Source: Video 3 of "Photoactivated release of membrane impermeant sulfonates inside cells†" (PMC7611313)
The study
The authors attach light-sensitive TFNB groups to the two sulfonates of sulforhodamine B, a red fluorescent dye that cannot cross cell membranes. The neutral caged dye (BCSR, diester 2) is meant to enter cells. They test its uptake, its location and its response to light in cultured human cells.

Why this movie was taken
It follows a field of living HEK 293T cells loaded with 100 nM diester 2, seen through a 40x objective with 555 nm excitation, the wavelength used to image rhodamine. The single greyscale channel is rhodamine-type fluorescence. The nitro groups of the cage quench the dye, so brightness depends on both the amount of dye and whether it is caged. One panel; the printed clock runs from 0 to about 1 min 49 s. Scale bar 40 µm.

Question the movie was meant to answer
Does the amount or distribution of fluorescence in the loaded cells change during 555 nm illumination, and if so, how, where and when?

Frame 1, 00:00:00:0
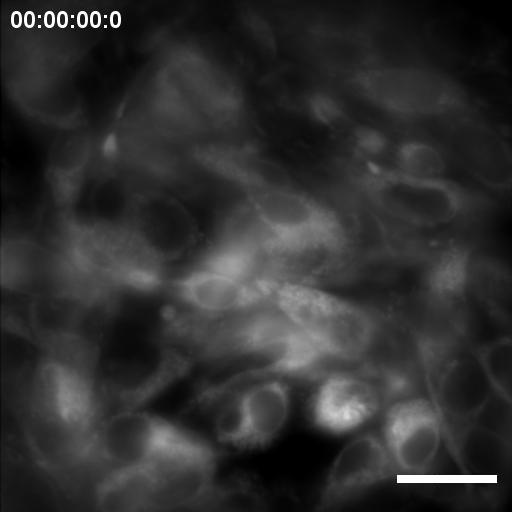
HEK 293T cells, an epithelial-like kidney line growing in crowded, overlapping layers, have taken up a rhodamine whose two negatively charged sulfonates are masked. Sulforhodamine B itself would be held out by the plasma membrane; the neutral diester should dissolve in the bilayer, cross it and settle in lipid-rich internal membranes. Its nitro groups quench the dye, so losing a cage would brighten a cell and restore a sulfonate charge, which could then change where the dye resides and trap it. The experiment asks whether 555 nm light, which excites the rhodamine, also drives this change, or only bleaches the dye.

At the start the cells already fluoresce, so the caged dye is incompletely quenched or some has already lost its cages. The signal is cytoplasmic: it is grainy and concentrated beside the nuclei, outlines several as thin rims, and leaves the nuclear interiors darker. That fits dye in endomembranes, probably ER and perhaps mitochondria, though no organelle marker confirms it. Neighbouring cells differ severalfold; a compact, rounded cell is brightest, perhaps because it is thicker or stressed. Out-of-focus cells add haze, so some apparent nuclear signal probably comes from above or below. One frame cannot separate dye amount from uncaging.

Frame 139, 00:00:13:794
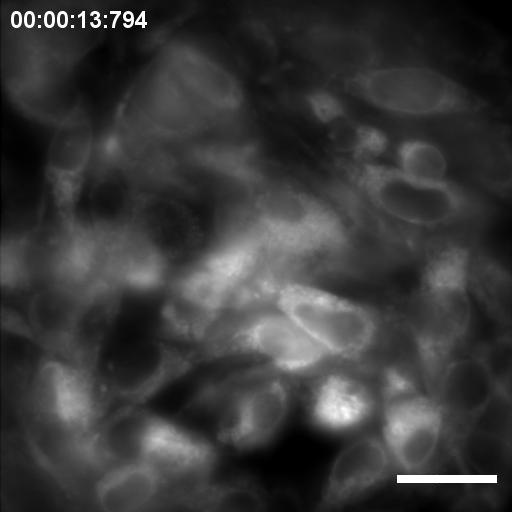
The loaded cells now fluoresce more strongly, so the dye's emission is rising rather than being lost to net bleaching. The gain builds smoothly over 14 seconds. It looks largest in the central group and the compact rounded cell, but weakly and strongly stained areas, at the centre and the edges, gain a similar fraction, about 20% of their starting brightness, while the cell-free gaps stay dark. Uncaging is a plausible cause: each lost nitro-bearing cage would relieve quenching of dye already inside, and a cell holding more caged dye would gain more light in proportion. Continued uptake could also contribute, and without an unilluminated control, light dependence is not shown.

The focal plane also shifts. Two adjoining central cells and several upper cells sharpen, while a lower cell with a bright crescent beside its nucleus blurs. That cell still brightens slightly as it blurs, making focus alone an unlikely explanation for the general rise.

The dye has not visibly relocated. In the sharpened central cells it still fills grainy cytoplasm and rims darker nuclei, consistent with endomembranes. Any dye that has regained a sulfonate charge is not obviously flooding the nucleus.

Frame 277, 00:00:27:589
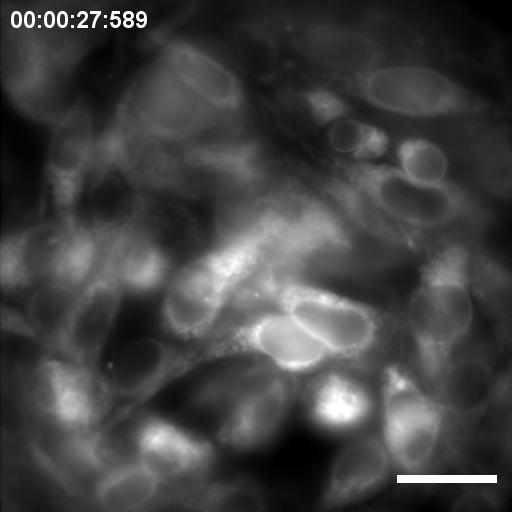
The loaded cells keep gaining fluorescence, by roughly 16% over these 14 seconds in dim and bright areas alike. The central group and the compact rounded cell look most changed because the same fraction of a larger signal is a larger step. A shared fractional rate is what uncaging of dye already inside the cells would give under fairly even light, with each cell's gain set by how much dye it holds. Continued uptake remains possible, and the gain still outpaces any bleaching.

The focal plane keeps drifting, smoothly rather than in a jump and somewhat more slowly than at the start: an elongated central cell and several small nuclei sharpen while the lower cell with the crescent blurs further. Part of the dark area left of centre now shows a nuclear outline, so it holds the nucleus of a weakly stained cell and is not wholly a cell-free gap.

In the adjoining central pair, the dye still marks grainy cytoplasm and continuous nuclear rims, supporting ER and nuclear-envelope membrane. One nucleus looks nearly as bright as its cytoplasm, while its neighbour's stays darker. Cytoplasm above or below probably contributes, so this is not yet evidence that freed dye is entering nuclei.

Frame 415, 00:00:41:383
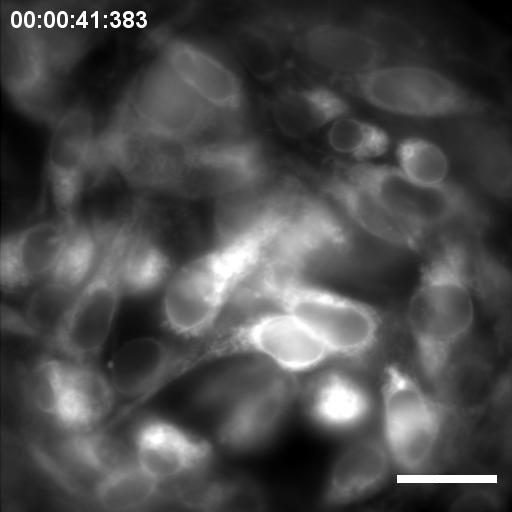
The loaded cells are still gaining fluorescence, gradually and with no sudden step, so unquenching or continued uptake still outpaces bleaching. The bright central cells gain most in absolute terms, yet weakly stained areas brighten by about the same fraction, near 13%. Cells holding more caged dye have more to unquench, so light-driven uncaging explains this simply; uptake would have to run in every cell in proportion to the dye already there. The compact rounded cell is now mostly at display white, and the elongated cell's brightest cytoplasm has begun to reach it, so neither can show much further gain.

The dye keeps its membrane-like distribution as it brightens. In the lower cell of the central pair, the nuclear rim and the cytoplasm beside it intensify. A thin band with a mesh-like texture, further supporting ER, runs away from that cell. It lies flush against the rim of the weakly stained nucleus, so it may be that dimmer cell's own cytoplasm rather than an extension of the bright one. The bright cell's nuclear area brightens as well, probably at least partly from cytoplasm above or below, while the adjoining nucleus stays darker than its rim.

Several nuclei at both sides sharpen as focus drifts, so their clearer rims do not show dye moving there.

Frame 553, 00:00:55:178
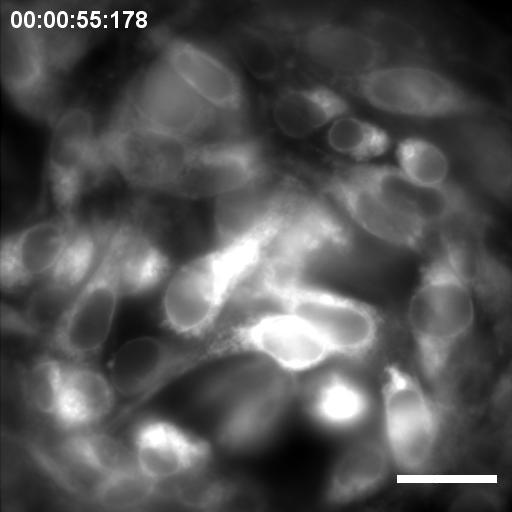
The loaded cells continue to gain fluorescence gradually over these 14 seconds, so unquenching or uptake still outpaces bleaching. Nearly all the cytoplasm beside the elongated cell's nucleus, and much of that in the lower cell of the adjoining pair, is now at display white, hiding further gain there.

The unsaturated cells rise together, by about 10 to 11%. Fairly bright cells at the left edge brighten as much as the cytoplasm above the central pair, and dim cells keep pace in proportion. Cells near the field edge gain no smaller fraction than those at the centre, so stronger central illumination is not needed to explain the pattern. Differences in how much dye each cell took up are enough to set how large its gain looks.

The dye keeps its perinuclear, reticular pattern. The pair's upper nucleus stays darker than its rim, while the lower nucleus brightens along with its surrounding cytoplasm, so nuclear entry remains unproven. Focus drift has slowed markedly, though several upper nuclei still gain slightly clearer outlines. The central cells show no obvious blebbing or retraction, so the rise is not accompanied by visible acute damage.

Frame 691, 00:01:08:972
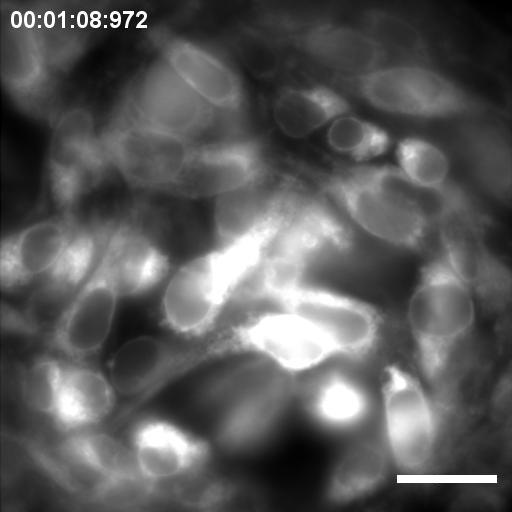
The loaded cells are still brightening gradually more than a minute into illumination, so unquenching or uptake has not yet been overtaken by bleaching. White saturation covers the elongated cell's cytoplasm and spreads over much of the lower cell in the adjoining pair, so these regions can no longer show whether the rise is slowing. Cells that remain below white do show it: they gain about 9%, a smaller step than in the previous 14 seconds. A shrinking store of caged dye or growing bleaching could slow the rise.

Cells near the upper edge brighten by about as large a fraction as unsaturated central cytoplasm, around 9 to 12%. In the two lower-left cells the nuclear areas rise similarly while the cytoplasm beside them runs into saturation. A common fractional rate still fits cells that differ mainly in dye content.

The dye shows no clear relocation. The lower cell's nuclear outline is disappearing into saturation, but the nuclei of its neighbour and of the elongated cell remain darker than the adjacent cytoplasm. Dye in these two cells thus still appears mainly associated with cytoplasmic membranes. Cell outlines remain intact, without obvious blebbing.

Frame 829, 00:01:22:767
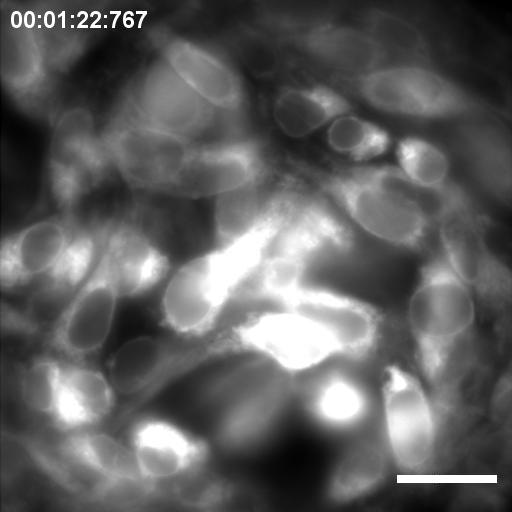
The loaded cells are still gaining fluorescence after more than 80 seconds, so unquenching or continued uptake still outpaces bleaching, though each 14 seconds now adds less, about 7% in areas below display white. The cytoplasm above the central pair and the nuclear areas of the two lower-left cells brighten gradually, with no step, and cells near the upper edge rise by a similar fraction. Focus is nearly steady, so drift is a poor explanation for these gains.

The weakly stained cell beside the bright lower cell brightens too: its nuclear area gains about 10% and the mesh-like band against it about 7%. It looks unchanged only because it starts dim. Its nucleus remains dark inside a faint rim, and the band stays far dimmer than the bright cell it approaches, so no spread of dye from that neighbour is visible. A smaller initial load is enough to explain the dim cell.

The lower cell's nuclear outline is now almost lost in saturation, which cannot be read as dye entering the nucleus. Where nuclei and unsaturated cytoplasm can be compared, their ratio mostly holds steady, so dye still favours the cytoplasm. The cells keep their shapes.

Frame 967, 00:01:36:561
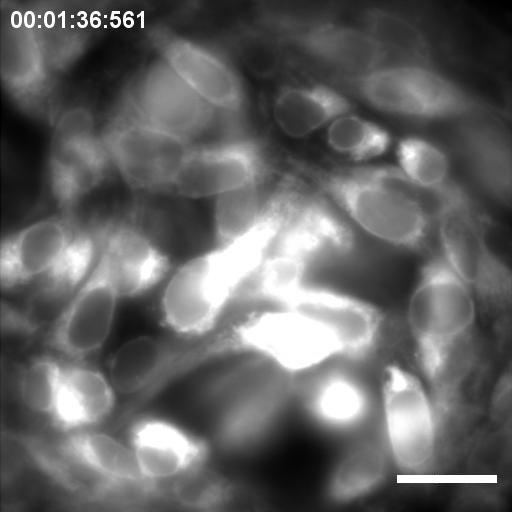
The loaded cells are still brightening about a minute and a half in, by about 6% over these 14 seconds wherever the display is not yet white. The supply of fluorescent dye, through cage loss or further uptake, therefore still exceeds bleaching, but by less than before: the rate of gain is about 60% of its initial value. The cytoplasm above the adjoining pair and the small round profile beside the elongated cell move gradually toward white. Upper cells gain about 5 to 9%, as do the lower-left nuclear areas, so cells keep their relative brightness because they rise together.

The elongated cell's nuclear area also brightens, but remains darker than its cytoplasm, as does the pair's upper nucleus. Passive passage through nuclear pores is commonly limited only at about 40 to 60 kDa [PMC9437005], far above the size of sulforhodamine B, so freed dye dissolved in the cytosol should tend to even out this contrast. Its persistence suggests that much of the emitting dye is still membrane-associated, perhaps with one cage remaining, although haze from overlying cytoplasm prevents excluding some nuclear entry. The lower cell is now almost uniformly saturated and uninformative. Cell outlines remain intact.

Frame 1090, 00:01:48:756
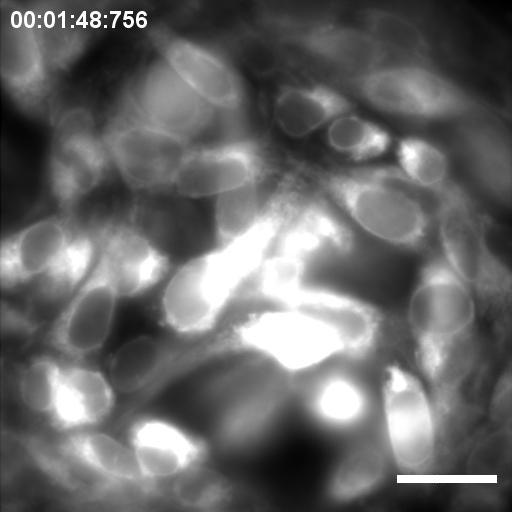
The loaded cells are still gaining fluorescence as the recording ends. Over these last 12 seconds unsaturated areas rise by a further 4 to 5%, at roughly half the initial rate, and no plateau is reached. The lower-left nuclear areas, the cells near the upper edge and the right-hand cells all take part. The slowing fits a dwindling store of caged dye, bleaching that is catching up, or both; saturation hides whether the brightest cells are still rising.

The dye ends where it began, in perinuclear, mesh-like cytoplasm around darker nuclei. The weakly stained cell is still dim, but it too has brightened severalfold in its nuclear area and about twofold in the band beside it. Across the movie, then, displayed fluorescence roughly doubles in most readable areas, smoothly and by a broadly common fraction, without clear relocation or visible acute damage. This fits unquenching of dye already held in internal membranes, with each cell's final brightness set mainly by how much it had loaded. This movie alone, without an unilluminated control, does not prove that 555 nm light removes the cages, or that both come off.

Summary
Living HEK 293T cells hold a rhodamine whose two sulfonates are masked by nitro-bearing cages. The neutral diester is meant to cross the plasma membrane; losing a cage should relieve quenching and restore a charge that helps retain the dye. At 0 s the cells already fluoresce in grainy cytoplasm beside darker nuclei. Fluorescence then rises smoothly to the end: about 20% in the first 14 seconds, 10 to 11% from 41 to 55 s, and 4 to 5% in the last 12 seconds. Displayed brightness roughly doubles overall (median 2.2-fold), while the rate falls to about half without reaching a plateau. Dim and bright areas, at centre and edge, gain similar fractions. Focus drifts mainly in the first 40 seconds, bringing different cells into view. Central cytoplasm reaches display white from about half a minute on, and by 1 min 23 s most of the lower central cell is saturated. Throughout, dye favours perinuclear, partly mesh-like cytoplasm and nuclear rims, probably ER with other endomembranes. Cells show no obvious retraction or widespread blebbing.

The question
The amount of fluorescence changes: it rises in nearly all readable cells from the first seconds to 1 min 49 s, without a visible step. Absolute gain is greatest in central perinuclear cytoplasm, but fractional gain is similar across the field. Distribution does not clearly change: readable nuclei remain darker, and once focus settles most nucleus-to-cytoplasm ratios stay flat, although saturation and haze could hide some nuclear entry. Unquenching by cage loss fits well. This movie alone cannot show that light causes the rise, but the paper's Video 4 supplies a comparison. It opens on this same field, already bright; neighbouring fields, described by the authors as not previously imaged, are about half as bright, and begin rising at about 1.5 to 2% per second when lit, close to the 1.4% at the start here. The field already lit rises far more slowly. That argues against continued uptake or lamp drift as the main cause, though those stops are brief and the focus differs. Whether one or both cages leave remains unknown.

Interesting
First, cells that differ severalfold in brightness gain by a broadly common fraction. This suggests one uncaging rate acting on unequal loads, rather than cells that remove cages at different speeds. The proportional rise is clear; the reading is probable. Fitting single-cell rates at several calibrated light doses, with a flat-field reference and no saturation, would test it.

Second, nuclei and cytoplasm rise nearly in step here, whereas in the 100x Videos 1 and 2 nuclei catch up with the cytoplasm over 3 to 5 minutes. In Video 2 the cytoplasm also dims late. Freed, charged dye may be leaving membranes for the cytosol and nucleus at larger light doses, but bleaching of the cytoplasm could also narrow the gap. Confocal imaging after a pulse of light, followed by darkness, would separate these. Several cells here also concentrate dye in a cap on one side of the nucleus; co-imaging of Golgi, mitochondrial and lysosomal markers would identify it.

Third, a small round profile, about 10 µm across, appears faintly beside the elongated cell by about 41 s and has a clear bright rim by 1 min 9 s. It could be a small cell or nucleus, a vacuole or a bleb, but focus drift may simply have revealed it; confidence is low. Focus-locked z-stacks with membrane and DNA stains, with and without light, would test this.

